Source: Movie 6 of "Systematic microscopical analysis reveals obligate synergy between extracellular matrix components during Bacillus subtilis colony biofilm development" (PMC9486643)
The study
The authors use time-lapse confocal microscopy to follow colony biofilms of strain NCIB 3610 and of mutants lacking extracellular matrix components, from the deposition of the founding cells onwards, measuring growth and movement.

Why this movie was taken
It belongs to the set covering the initial colonisation phase. The strain is the epsH deletion mutant, which cannot make the matrix exopolysaccharide. A 1 µl spot of liquid culture was dried on MSgg agar (1.5%) and kept at 30 °C; drying leaves a patch of founding cells with a dense 'coffee ring' of cells at its edge. About 20% of the founding cells constitutively express GFP (shown in grey) and 80% are unlabelled and dark, to give contrast; both are epsH mutants. GFP brightness serves as a proxy for cell density. Single panel, 10x objective, one image every 10 min; the printed clock runs from 0h:30m to 10h:40m. Scale bar 100 µm.

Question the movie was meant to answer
How do cells without exopolysaccharide grow and arrange themselves on the agar during the first hours after deposition, inside the deposited patch and around its edge?

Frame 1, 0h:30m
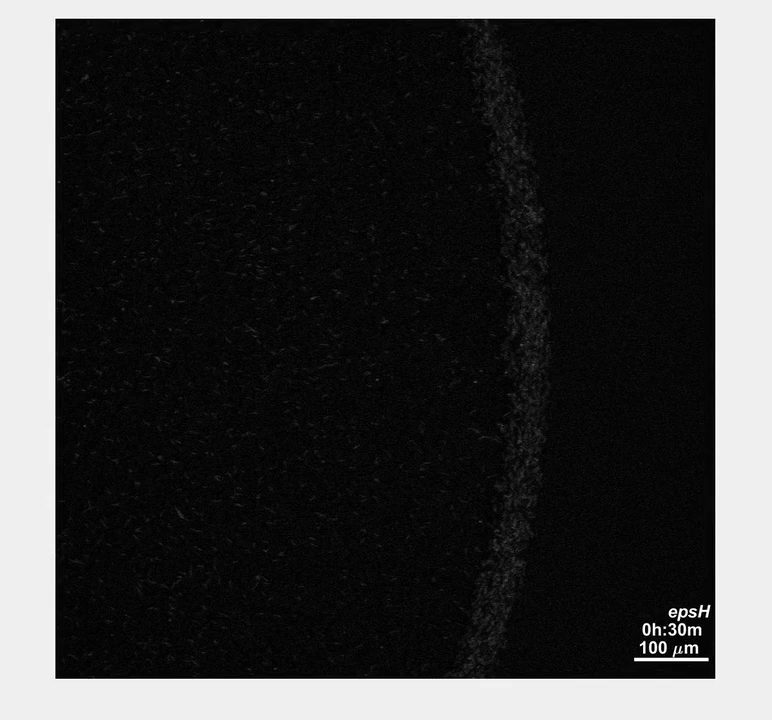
These founding Bacillus subtilis cells have just been stranded on MSgg agar. As the droplet dried, evaporation at its pinned edge probably carried cells outward. They are now packed into a coffee ring roughly 50–60 µm wide, while the interior holds scattered single rods or short chains and the agar outside is empty. Most interior rods lie closer to the radial direction than across it, which the same outward flow, or the receding liquid, could have imposed. Only about one founder in five carries GFP, so the dark gaps, especially within the ring, also contain unlabelled siblings.

In the wild type, growing cells typically form chains, and a subpopulation with Spo0A active and SinR repressed makes exopolysaccharide and TasA fibres. The exopolysaccharide binds cells together; it is also thought to help draw water into the colony, although a recent preprint assigns most of that swelling to poly-γ-glutamate (PMC12934947). The epsH mutant lacks this polymer but should still grow, divide, build flagella and secrete surfactin. The movie therefore asks how far growth, pushing between cells and any motility can fill the patch and carry cells past its edge.

At 30 minutes the layout is still that set by drying. GFP is dim throughout, as expected of a thin layer, and no microcolonies or outgrowth are visible. The cells are probably in lag, adjusting to the new medium, though one frame cannot show that.

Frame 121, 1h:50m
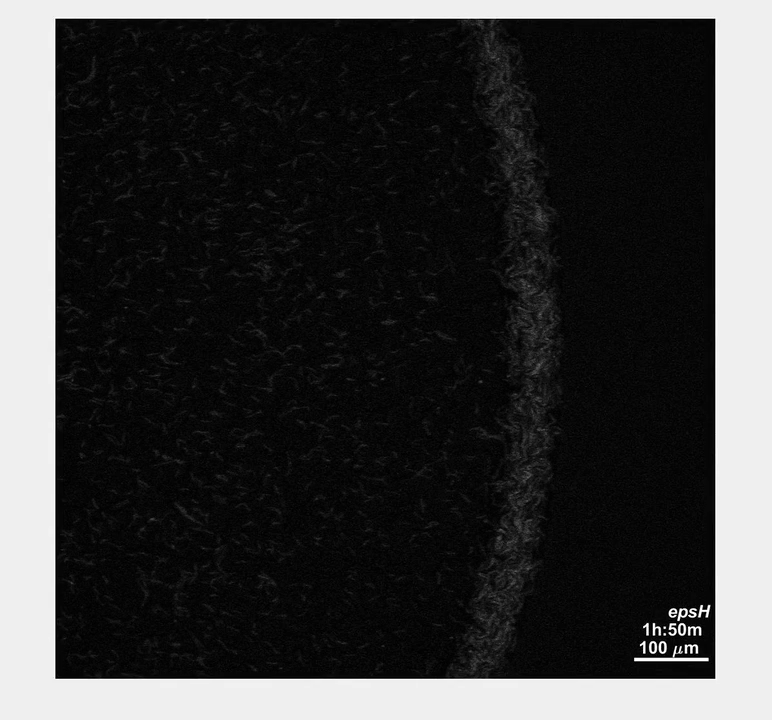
The founders have left any lag and are growing, mostly by lengthening where they landed. In the interior, many short rods have become curved filaments, the longest tenth extending from about 12 to 18 µm, while interior GFP roughly doubles; longer cells are already discernible by about 0h:50m. Daughters probably stay joined end to end after division, as in *B. subtilis* chains whose cell-separating autolysins are low, although septa are not resolved here. Recognisable cells keep their places and neighbours, so swimming or swarming contributes little so far.

In the coffee ring, the same growth happens under crowding. Cells have little free space to lengthen into, so chains probably push on one another, bend and align locally; the grainy ring now shows wavy bundles. Its outer edge has moved out only about 10 µm, with small tufts of cells protruding, yet its GFP per area rises by more than half. The first doubling of the ring's cells is therefore taken up mainly by closer packing, or some overlap, rather than by spreading, unless each cell has also become brighter. Elongation and this slight spread do not need exopolysaccharide. Whether its absence limits later expansion cannot be judged without wild type.

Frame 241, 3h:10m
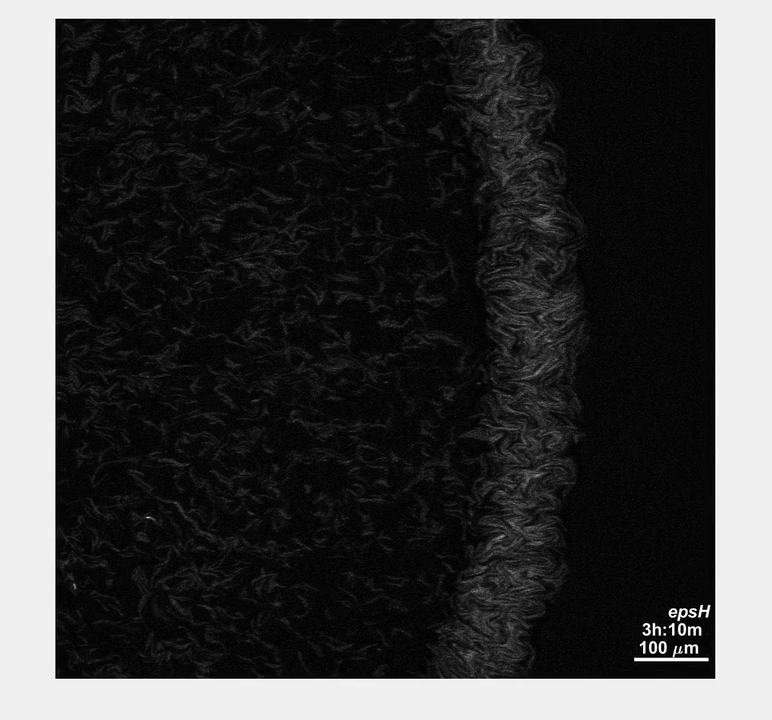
The ring's cells are now turning growth into spreading. The ring has widened by nearly two thirds, to roughly 110–125 µm, its outer edge gaining about 30 µm of bare agar and its inner edge about 20 µm of the patch. This two-way movement suggests that crowded, lengthening chains push into whichever side is free, with somewhat less resistance outside. The advance is gradual, about 0.4 µm per minute, with no sudden rafts or streams as in swarming. GFP per area in the ring rises by about half as well, so the widening does not absorb all the growth: chains are probably also packing more tightly or beginning to overlap, although higher GFP per cell could contribute.

Within the ring, chains have become folded, aligned bundles that loop back at the outer edge, as expected when growing filaments buckle under compression. Alternating labelled and dark strands suggest that daughters stay beside their kin, the dark ones being mostly unlabelled siblings.

Interior founders are becoming longer, curved bundles close to their original positions, and their GFP nearly triples, their fastest growth so far. Side-by-side packing at this stage therefore does not require exopolysaccharide; other adhesins or simple confinement could suffice.

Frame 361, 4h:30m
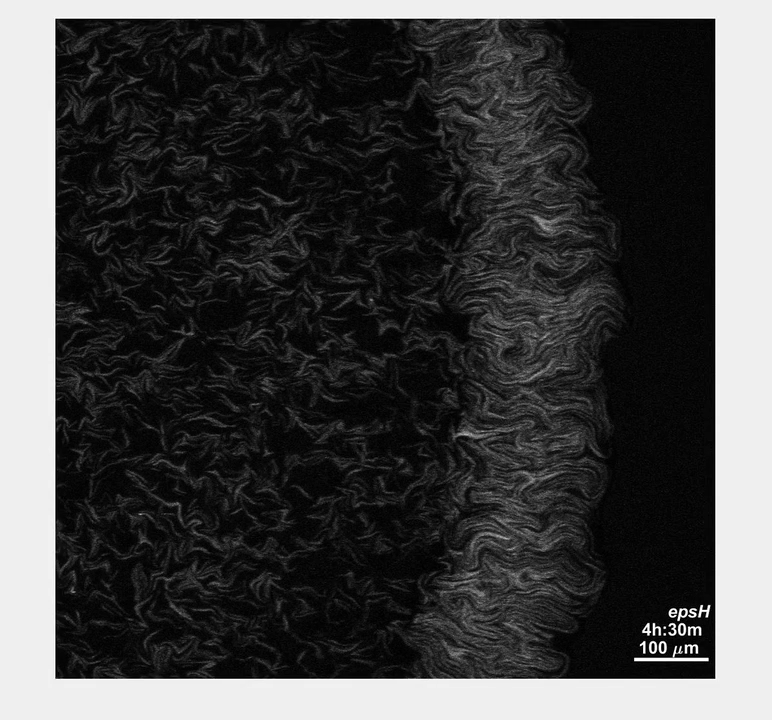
The ring's cells keep spreading by growth, which now draws their folded chains into longer, smoother bundles running mostly across the ring. Each stretch is hemmed in by neighbours that are also growing, so expansion is released mainly outward or inward, and this flow probably turns chains along it. Individual folds and a small whorl remain recognisable while they enlarge, so chains move as a connected sheet rather than as free swimmers, even without exopolysaccharide.

The ring has widened to about 170–200 µm, its outer edge gaining roughly 45 µm (nearly 0.6 µm per minute) and its inner edge about 30 µm. The modest outward bias persists; fresher nutrients or fewer obstacles outside could explain it. GFP brightens overall and most at a few persistent folds, where compressed chains may be starting to stack.

Interior bundles thicken and become sharply kinked in place, probably because lengthening chains buckle against surface friction and neighbours. In another chaining *B. subtilis* strain, friction along the chain localises buckling into such tight bends once a critical length is passed (PMC6533293). The dark spaces between bundles are narrowing; some are probably still bare, but others may hold unlabelled chains.

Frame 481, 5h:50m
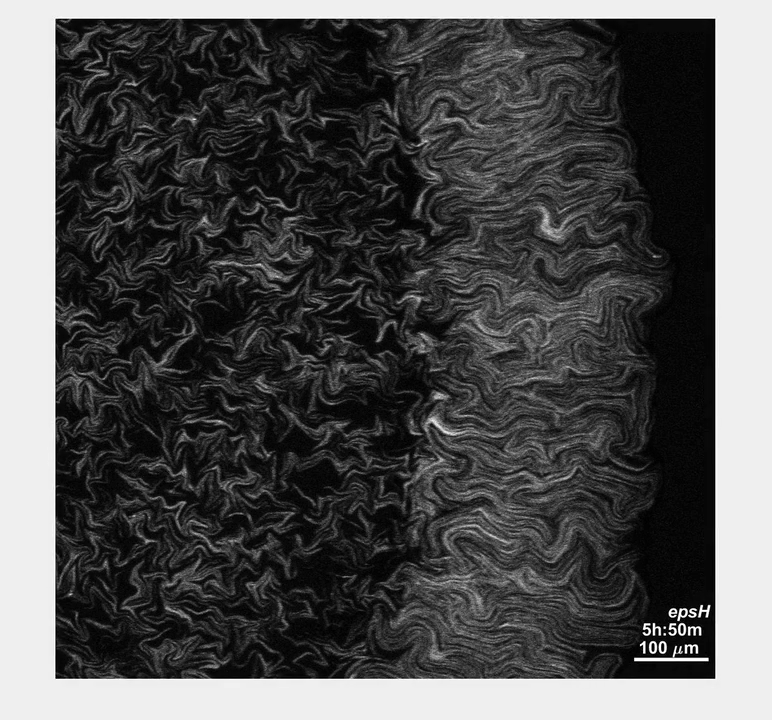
The ring's cells grow throughout its width, and the added length sums outward. A bright fold in mid-ring hardly shifts while it bends into a hook, yet a fold at the inner margin travels about 40 µm into the patch and the outer edge advances 60–65 µm (0.8 µm per minute, up from 0.6). This graded movement is the signature of a sheet pushed apart by its own growth, not of active migration at the rim.

The ring is now about 310 µm wide, but its proportional widening has slowed slightly while GFP brightens, so some growth may be going into stacking. Folds deepen, and outer chains swing parallel to the edge in looping lobes, probably because friction with the agar resists their advance.

Interior founders lengthen into dense zigzag bundles, still in place. The ring's inner front is reaching the nearest ones, though gaps remain. Cohesive spreading thus continues without exopolysaccharide, probably held together by chaining.

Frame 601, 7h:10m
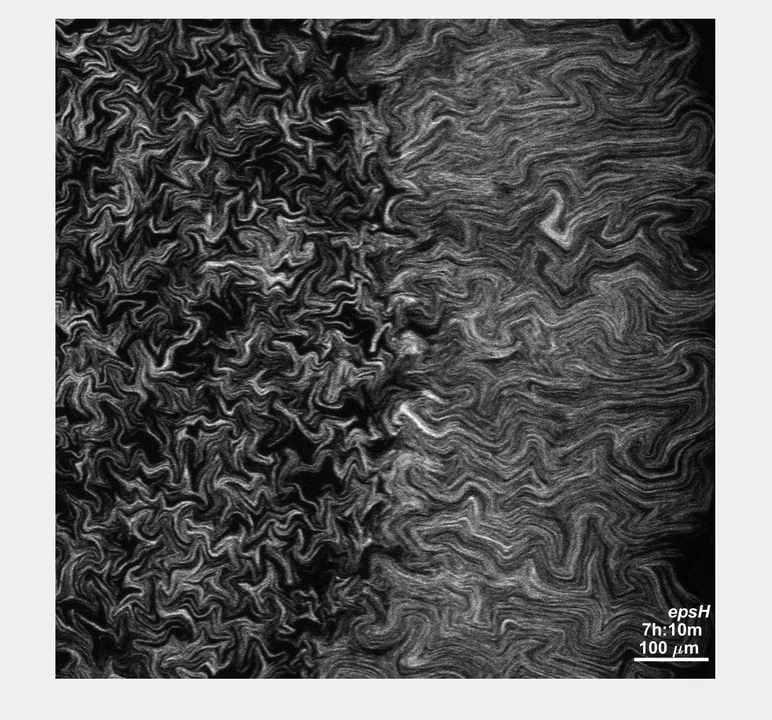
The ring's cells spread faster because a wider growing sheet adds more new length behind its margin. The outer edge has gained roughly 75–110 µm (about 1–1.3 µm per minute, up from 0.8) and now leaves much of the field. The mid-ring hook moves only about 5 µm, while a bright chain tip close to the rim is carried outward about 50 µm, so the rim beyond it grew too. This supports growth-driven pushing. Outer bundles are drawn out across the ring in some stretches but stay folded in others, as expected if friction resists the flow unevenly.

On the inner side, a bright fold travels about 40 µm, no faster than before, as the front abuts interior chains. Their growth probably opposes it.

Interior founders become thicker, brighter, tightly zigzagged bundles, largely in place. Their dark spaces shrink but persist, and some may hold unlabelled chains. Without exopolysaccharide, cells thus fill the patch mainly by local growth and buckling. Interior GFP rises less than twofold, after more than doubling in each of the three previous intervals, so growth may be starting to slow as crowding sets in, although stacking beyond the focal plane could hide some of it. The edge accelerates nonetheless, because its speed sums growth over the whole widened sheet.

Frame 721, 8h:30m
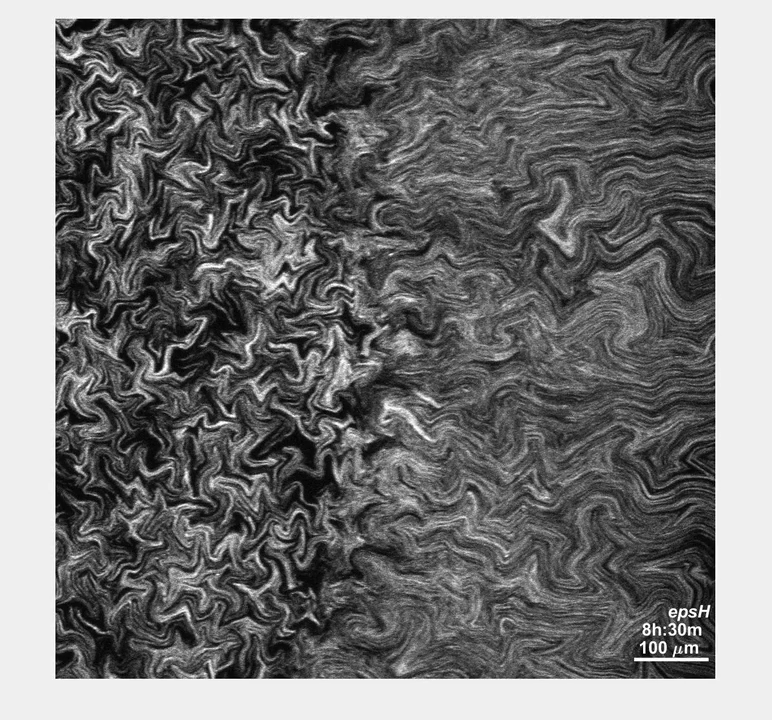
The sheet of chains is now slowing from the inside outward, while the interior goes on filling. Only the ring's outer part still pushes outward appreciably: the mid-ring hook stays put, a fold nearer the rim travels about 40–50 µm, and the outer edge leaves almost the whole field. On the inner side, the bright fold moves only about 15–20 µm, less than half its earlier advance, and the front is almost stationary by the end of the interval. GFP in mid-ring rises less than 10%. Because chains there also move less than before, export alone does not explain that plateau; cell growth has probably slowed, or new layers lie outside the focal plane.

Interior chains have no outlet. Their zigzags remain recognisable and in place, but GFP rises by about half, so cells are accumulating locally, probably by tighter packing and stacking, although a rise in GFP per cell could contribute. Their resistance would help explain why the inner front stops. Even so, this rise is slower than the previous near-doubling, so the interior is slowing too, perhaps as local nutrients run down.

Many dark spaces keep their shapes despite the crowding, so some probably hold unlabelled chains rather than bare agar. Neighbouring chains still keep their arrangement, with no sign of swarming.

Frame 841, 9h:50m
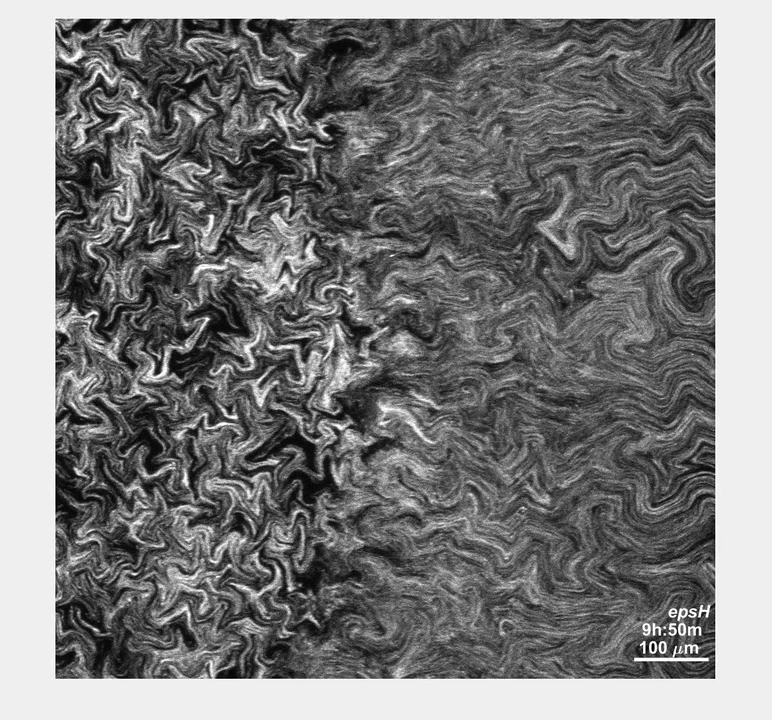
The chains have largely stopped moving across the agar except in the outer ring, and even there they are slowing. The inner fold and the mid-ring hook no longer shift measurably, so the ring's inner front has stalled against the interior chains. Nearer the rim, a large fold is carried about 30 µm outward and overhangs into a loop, but about two thirds of that movement falls in the first 40 minutes. Nearby chains that ran nearly straight outward become wavy, as expected if they lengthen faster than the cells ahead move away. GFP rises by more than a quarter in this outer part but hardly at all in mid-ring, so compression is probably now packing or stacking cells near the rim as well.

Interior zigzags keep their shapes and positions while GFP rises by about 20%, well below the previous interval. Cells probably go on accumulating by packing and stacking, although more GFP per cell remains possible. Stalling and slower GFP gain in both populations would fit growth slowing as local nutrients run down, which the movie does not report directly. Without exopolysaccharide, the founding layout is still preserved, with the interior's tight kinks distinct from the ring's longer folds.

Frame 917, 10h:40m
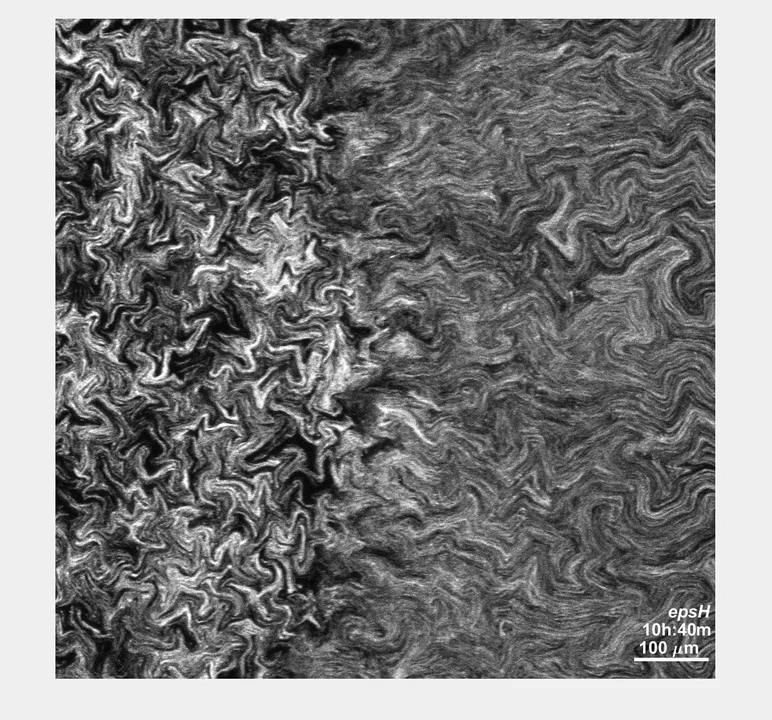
The chains are now almost locked in place, including those of the outer ring. The inner fold, mid-ring hook and interior zigzags hold their positions, and the large fold near the rim creeps only about 5–10 µm outward in 50 minutes, well under half its average speed in the previous interval. Outer chains still bend into slightly tighter waves, so some elongation probably continues against resistance ahead. GFP rises by only about 5% in the interior and the outer ring and hardly at all in mid-ring, so neither spreading nor accumulation now shows much growth. Nutrients or oxygen may be running down, but added layers outside the focal plane could also escape detection.

Over the whole movie, cells without exopolysaccharide lengthen, stay beside their kin, fill most of the patch and push the ring outward as a connected sheet, with no visible swarming. The polymer is therefore dispensable for this early, growth-driven layout, which probably relies on chaining and confinement. In the study's wild-type movie the layout is similar, but outer chains in the same part of the field are still moving outward at about 0.5 µm per minute just before this stage. That suggests the polymer may help spreading continue, though one movie of each strain cannot establish it.

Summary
Founder cells without exopolysaccharide colonise the agar by growing as chains that probably stay joined after division, so elongation both fills space and generates pushing forces. At 0h:30m, drying has left a dense coffee ring and scattered interior rods lying mostly along the radius. By 1h:50m the cells are longer, curved filaments that stay where they landed, and both regions have roughly doubled in GFP.

From 3h:10m to 5h:50m, crowded ring chains buckle into folded bundles and spread both ways, with a modest outward bias, widening the ring from about 110–125 to 275–305 µm while it also brightens. Mid-ring folds barely move while both margins advance, as expected of a sheet pushed apart by its own growth. The outer edge accelerates from about 0.4 to over 1 µm per minute until it leaves most of the field by 7h:10m.

Interior chains meanwhile buckle into zigzags in place and brighten, probably through packing and stacking. They oppose the ring's inner front, which stops at about 8h:30m. The outer ring then slows as its chains become wavier, and by 10h:40m nearly everything is locked in place with the founding layout still recognisable.

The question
Inside the patch, sparse founders grow into kinked bundles that stay in place and progressively fill the space between them. At its edge, the dense ring becomes a connected sheet of long folded chains that pushes onto bare agar and inward until it meets the interior chains. No swarming is visible.

The movie answers the descriptive question clearly: 0h:30m, 3h:10m and 5h:50m show growth and spreading, and 8h:30m and 10h:40m show the contrasting arrangements. It answers only partly for late edge expansion, which leaves the field, for complete filling, since unlabelled cells are dark, and for thickness. The study's wild-type movie shows the same early sequence, with its edge gaining about 160 µm by 5h:50m against about 140 µm here, and with outer chains still moving when those here have nearly stopped. With one movie each, that is a hint, not a measured contribution of the polymer. In other work an eps mutant started from a toothpick inoculum on a related medium did not expand at all and could not form looping bundles at the colony edge (PMC4403855), so the folded loops seen here early on show that chain buckling itself does not need the polymer.

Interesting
1. The interior starts several times dimmer than the ring but ends about equally bright on average, with brighter bundles and darker spaces. From 1h:50m to 5h:50m GFP summed across the widening ring and GFP in the interior multiply by similar factors, so the two populations probably grow at similar rates; the ring exports much of its growth sideways while the interior keeps its own. Stacking and GFP per cell remain unresolved. Calibrated z-stacks and cell counts from both regions would separate these.

2. Interior chains form short, tight kinks, whereas ring chains form long, smoother folds. Founder density and freedom to expand may set the buckling length and therefore how labelled and unlabelled kin are arranged; friction with the agar, which localises buckling in another chaining strain (PMC6533293), could act too. I am confident of the difference, moderately so of this explanation. Varying inoculum density, or comparing mutants with altered cell separation, would test it.

3. Inward and outward movement divide along a nearly still line close to the founding ring, near a hook that stays almost fixed in mid-ring. Motion then dies away from this line outward, reaching the outermost visible chains last. Growth running down, rising friction with distance, or pinning to the agar could each explain this. Velocity maps around the whole ring, on agar of different stiffness, wetness or nutrient content, would discriminate.

